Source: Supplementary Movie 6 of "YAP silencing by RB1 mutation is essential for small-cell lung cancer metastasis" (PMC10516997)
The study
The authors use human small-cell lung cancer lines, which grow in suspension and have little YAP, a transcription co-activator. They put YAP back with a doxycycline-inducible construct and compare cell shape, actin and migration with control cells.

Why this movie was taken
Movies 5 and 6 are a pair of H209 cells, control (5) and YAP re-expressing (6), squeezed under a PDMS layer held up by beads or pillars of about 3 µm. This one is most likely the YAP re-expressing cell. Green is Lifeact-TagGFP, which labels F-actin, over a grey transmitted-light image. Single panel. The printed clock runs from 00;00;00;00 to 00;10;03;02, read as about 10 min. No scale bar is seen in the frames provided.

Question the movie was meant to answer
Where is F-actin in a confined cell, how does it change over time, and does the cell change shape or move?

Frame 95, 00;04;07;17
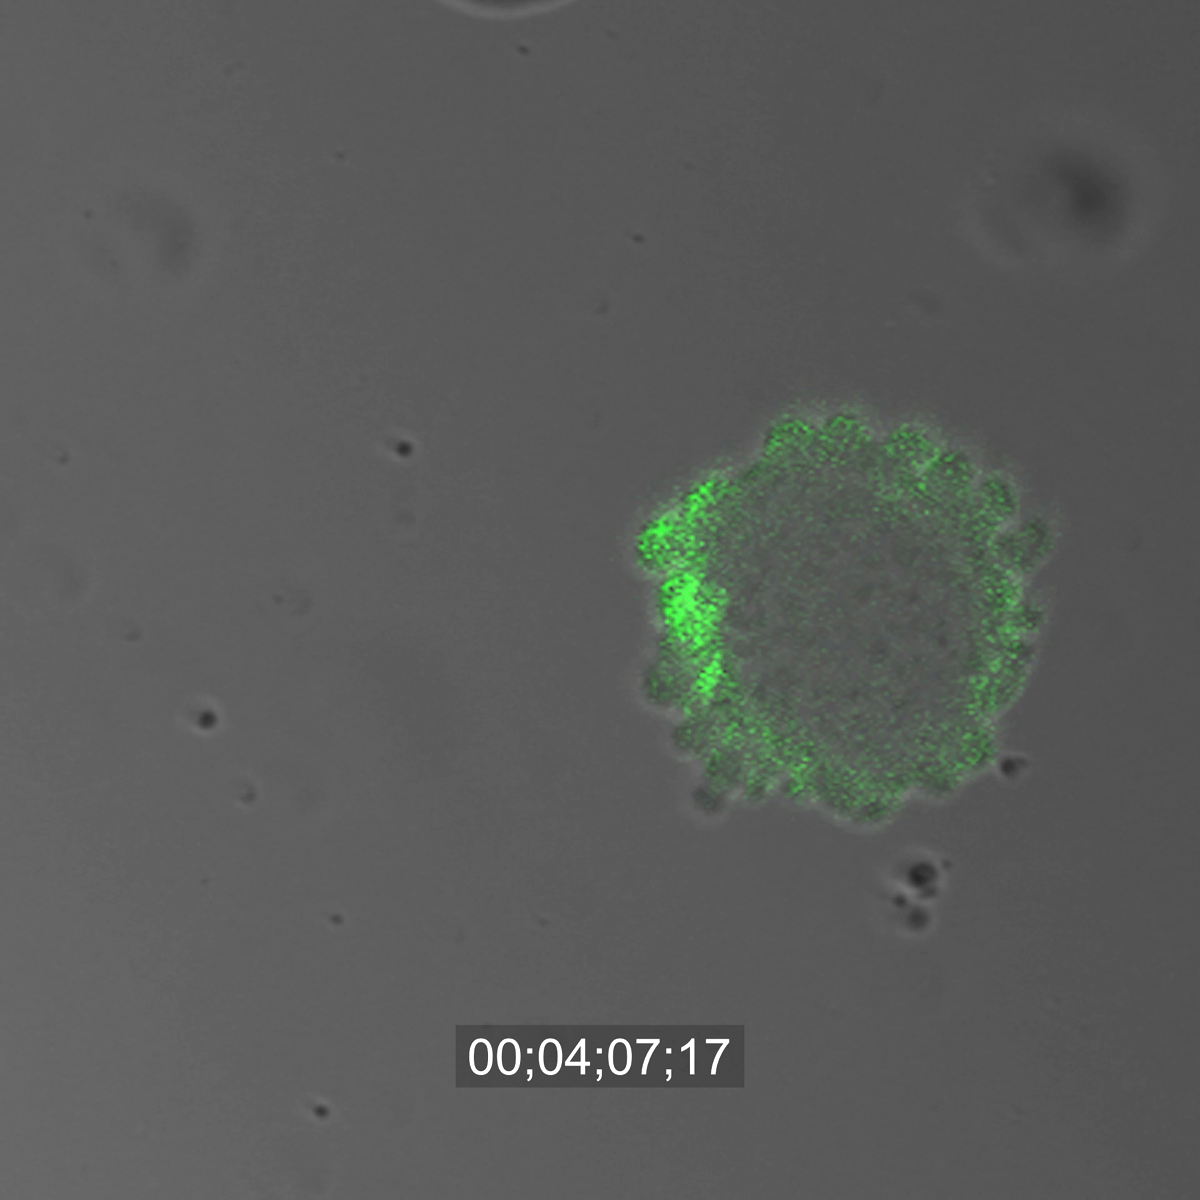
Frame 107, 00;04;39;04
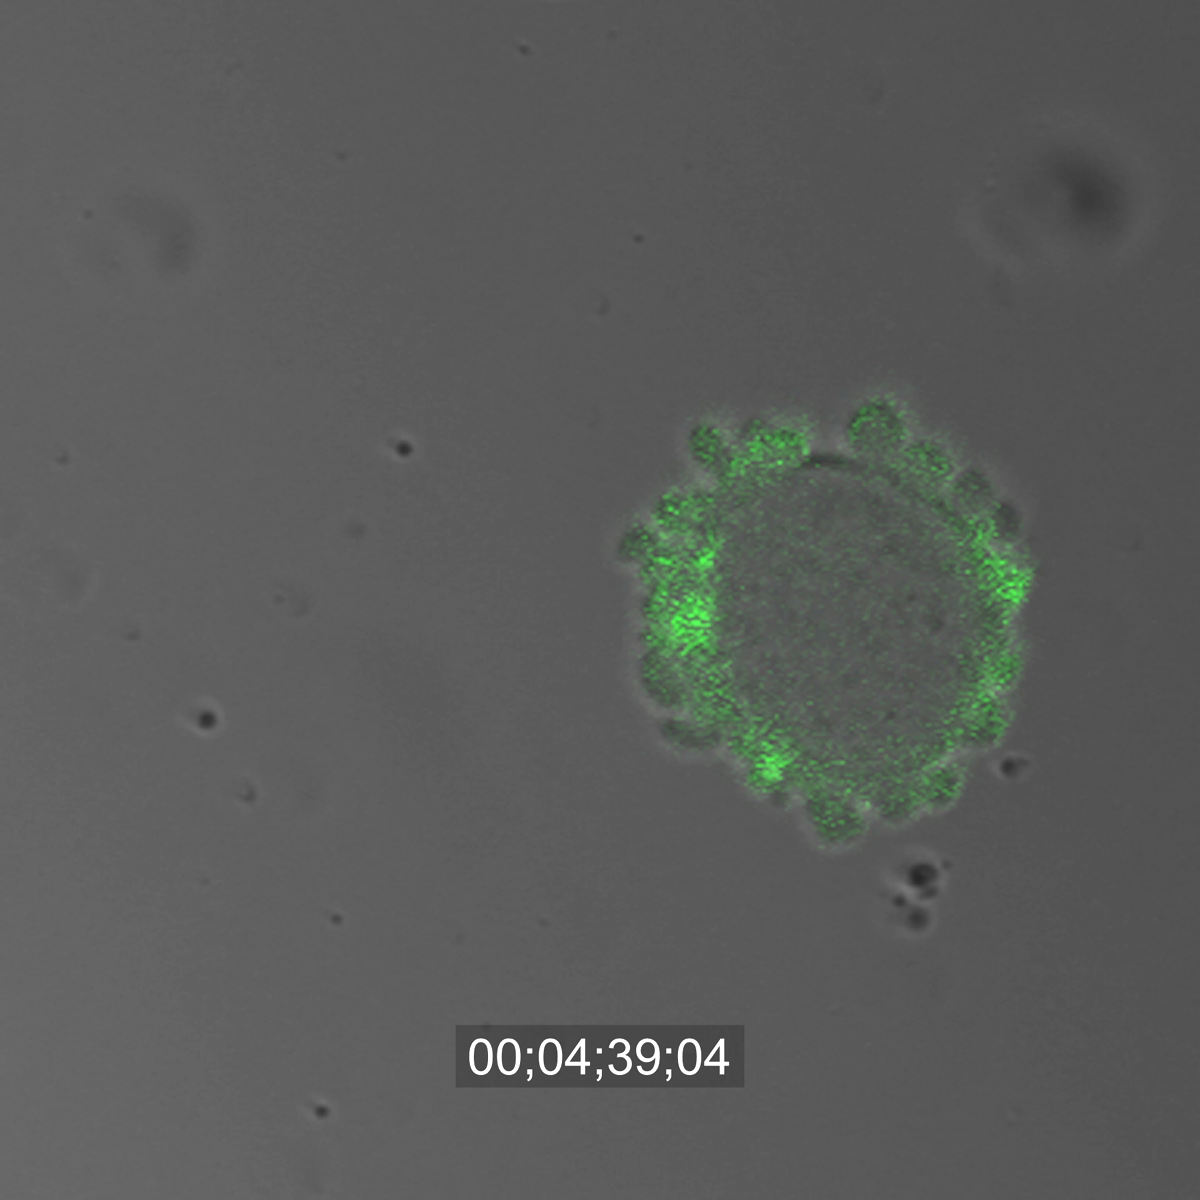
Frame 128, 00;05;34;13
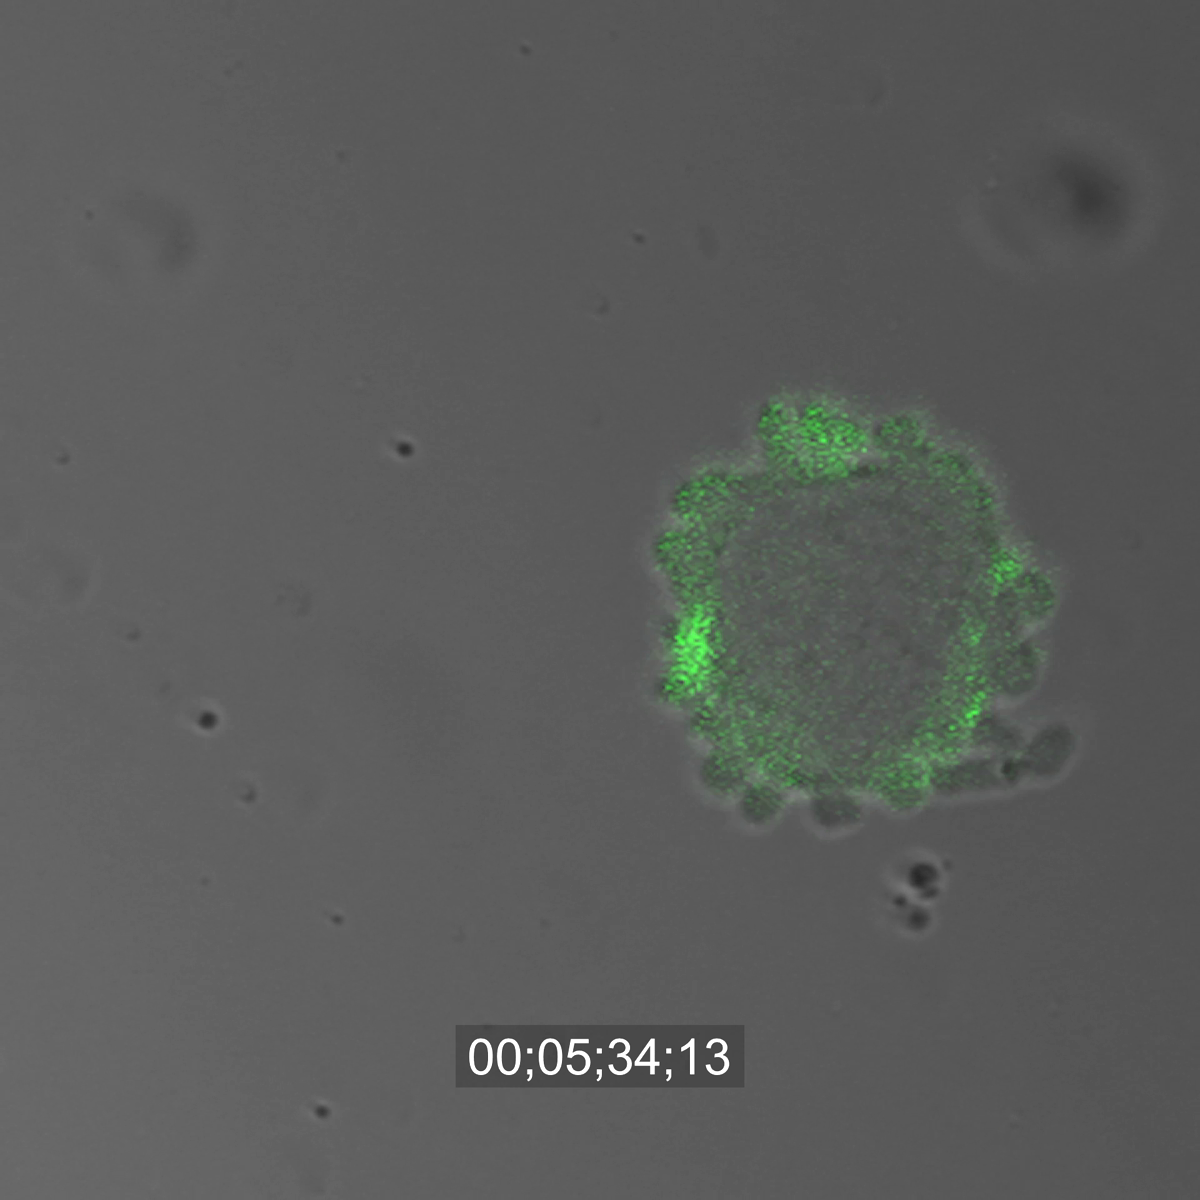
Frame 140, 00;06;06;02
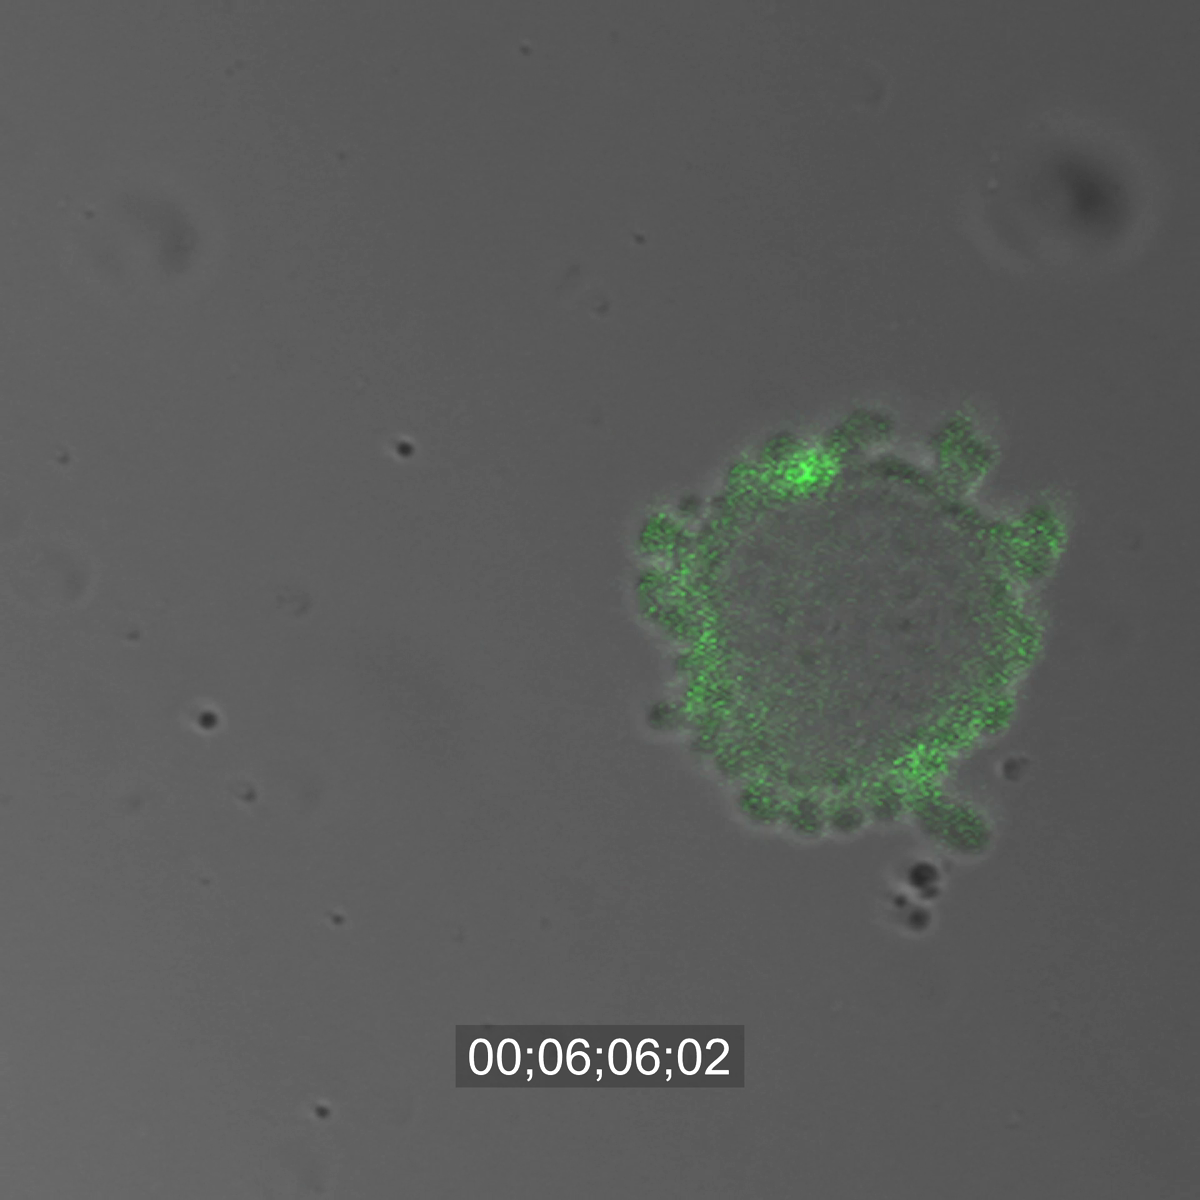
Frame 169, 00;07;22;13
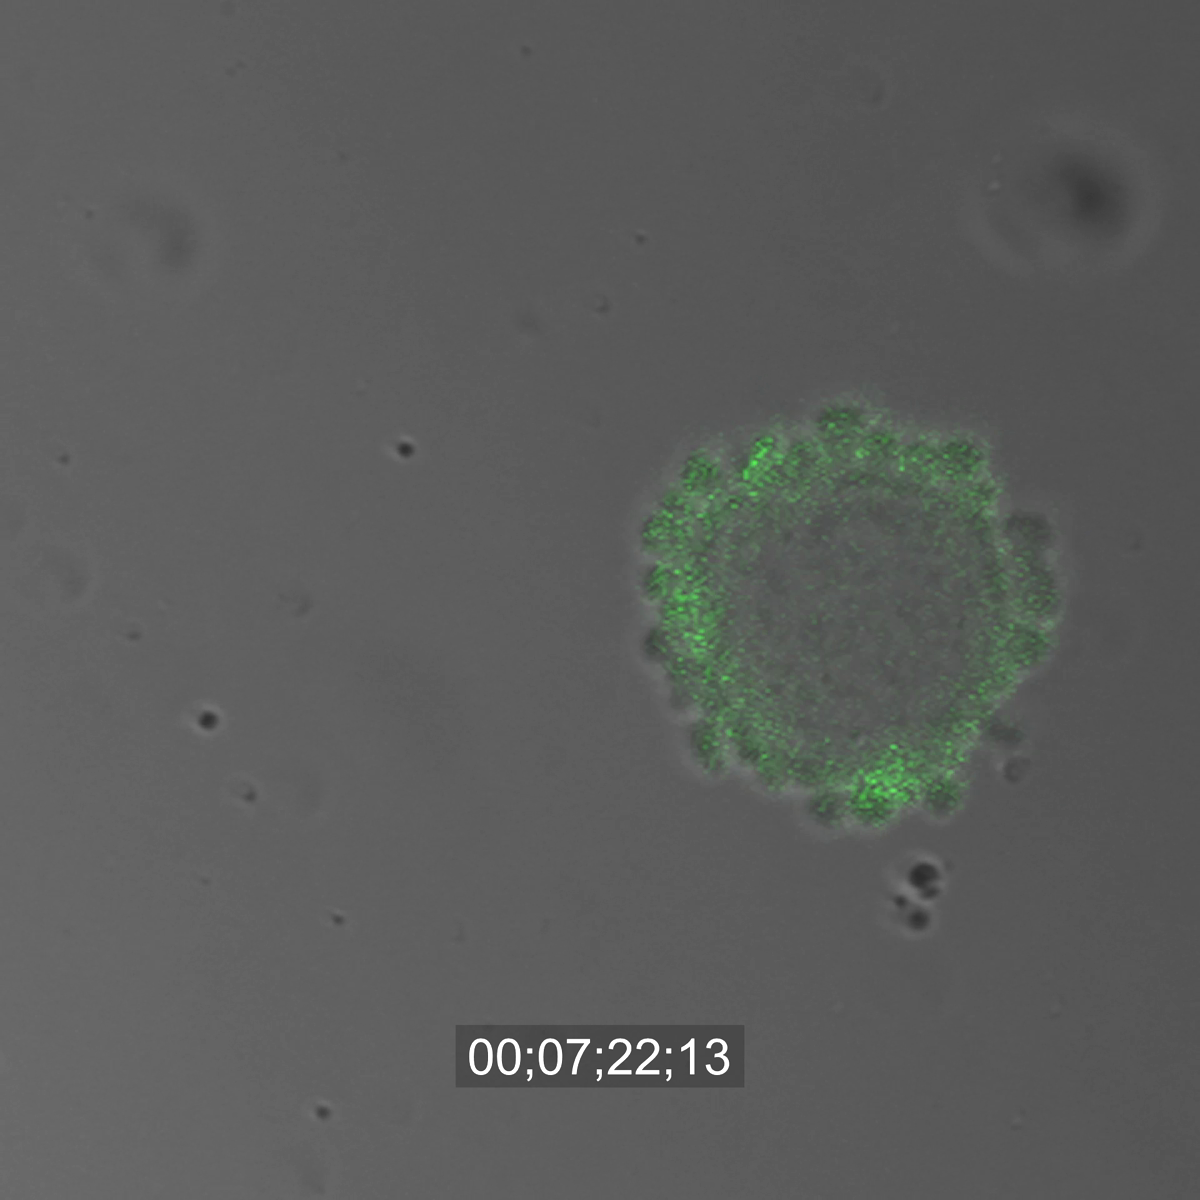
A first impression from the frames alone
Long tubular blebs regain Lifeact several times more slowly than rounded blebs. Seen: the tube of 5:34 is long and nearly free of Lifeact, fills over tens of seconds while shortening above a dense root, and ends as an F-actin wedge by 6:53. The earlier tube of 1:40 is also only partly filled by 1:58. Most rounded blebs fill within one or two roughly 10 s image renewals. Inference: a narrow neck may limit delivery of actin or nucleators, or the fill may advance from the base as a front. The slender lower left protrusion at 9:44 also has an F-actin-rich base and a dim tip. A geometric limit on cortex assembly would let a bleb keep expanding once it becomes tubular.

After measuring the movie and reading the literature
Some long cell blisters regain actin slowly
In one squeezed cancer cell, two of four long finger-like membrane blisters took about 40-50 seconds to regain their actin lining, while most short or round ones were largely refilled about 10 seconds later; why is not known.

The decisive tests could not be run: neck width was not measured, there is no soluble marker, and images come only every 9.8 s (62 distinct images). No other movie can help: Movie 4 has tubes but no Lifeact, and the Lifeact control forms a stable bleb.

When a bleb blows out, its membrane is bare of F-actin; a cortex is then rebuilt and pulls it back. The first reader proposed that long tubular blebs rebuild it several times more slowly than round ones, because a narrow neck or an advancing front limits supply.

I measured Lifeact at bleb tips relative to the cell mean, which removes bleaching. Of four tubes caught dark, two are slow: 5:34 (0.18, 0.26, 0.50, 0.80, 0.63, 1.15) and 1:40 (0.12, 0.66, 0.74, 0.84, 1.11). One is cut short by the movie's end (0.06, 0.44). One, at frame 20, which the reader did not use, goes 0.20, 0.88, 2.27. Fourteen round or short blebs have a median of 1.27 one image later, and 13 of 14 reach 0.87. Even the frame-20 tube is below 12 of those 14 after one step, but it has caught up by the second. So "several times slower" holds for 2 of 4 tubes in one cell, not for tubes in general.

Height when first dark predicts a dimmer tip one image later (Spearman -0.81, n=18; -0.63 in 14 rounded blebs). This weakens to -0.43 with automatic regions and disappears among rounded blebs (-0.13) when height one image later is used. It is suggestive only.

The cause is open. Several tubes show a base-to-tip fall, as supply from the base would give. Against a strict front, the far half of the 5:34 tube is roughly even at u36-37. That tube is also a poor example: it swings more than 140 degrees about its root, and its newly covered pixels are dimmer than retained ones in 6 of 7 images, so it may be re-expanding sideways or be successive protrusions.

I lean towards the reverse reading, at about 0.4: where cortex assembly is late or slow, the bleb keeps growing. It is inferred, from published work in which mDia1 loss slows assembly and enlarges blebs and calcium entry prolongs expansion.

The parts of the source paper seen report only F-actin polarity and brightness. Figs. 4 and 6 were not viewed.

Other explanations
1. Geometric limit by length or neck (the reader's): about 0.2. Neck width was never measured, and no soluble marker or subsecond image exists, so it cannot be decided. For: all four tubes are at the low end after one step; base-to-tip falls at 1:40 (1.19 to 0.30, u11), at u18 (1.40 to 0.44), at 9:44 (0.75 to 0.04) and in the 5:34 tube at u35 (1.77 to 0.20-0.31). Against: the frame-20 tube caught up by its second step; at u36-37 the far half of the 5:34 tube is roughly even (0.36-0.79; 0.70-1.26), not a clear front. A diffusion estimate (assumed actin D 5 um2/s and tube 7-10 um, no scale bar) gives 5-10 s.
2. Renewal by sideways re-expansion, or successive protrusions from one root, at 5:34: about 0.2 overall, higher for that tube. For: its axis swings from -14 to about +130 degrees by u39; 34-81% of its pixels are newly covered per image (u34-39), and these are dimmer than retained ones in 6 of 7 images. Against: at u36 they are 0.55 and 0.50; the leading side is not the dimmer one after u35. It does not explain 1:40, which does not swing.
3. Measurement effect: about 0.15. For: short-bleb ROIs include base cortex and retraction; automatic ROIs weaken the relation; the 9:44 tube has a softer rim than every rounded bleb (1.39 against 1.56-2.73). Against: the other three tubes' rims (1.92-2.17) overlap the rounded range; bleaching is normalised.
4. Contact with debris that the 5:34 tube touches: about 0.05, untested.

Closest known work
Nearest, opened in passages: PMC4110400. Blebs start without F-actin and rebuild cortex; mDia1 loss gives larger blebs and twofold slower assembly. Same link of slow assembly and large blebs; differs by using perturbations, and the passages read do not compare tubes with round blebs in one cell.
PMC7817837 (opened in passages): calcium entry delays cortex reassembly and enlarges blebs.
PMC4632591 (opened in passages): retraction model; expansion 10-30 s; cortex created at once.
PMC3989058 (opened in passages): review; new cortex possibly stalls expansion.
PMC13083957 (opened in passages): a large protein complex is retained in expanding blebs.
PMC8253594 (abstract only): cofilin at leader-bleb necks.
Not readable: guessed id for Charras 2006 and id read off a reference for Aoki 2016.
Left as possibly new: filling time varying with bleb length within one unperturbed confined cell, suggested only.

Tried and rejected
Same-pixel persistence as a fill measure: fails for moving tubes (14% of 5:34 tube pixels remain). Automatic tip ROI: same weakness, reported anyway. A dim leading side as sign of sideways renewal: not found. Repeated frames removed. A debris particle picked up as a newborn bleb (u14) excluded. Height-by-pixel-age table is mixed with retraction, not used. Correction to the first version: it called the frame-20 tube as fast as many round blebs; after one image it is below 12 of 14. It also quoted only the one image in which newly covered and retained pixels were equally dim.

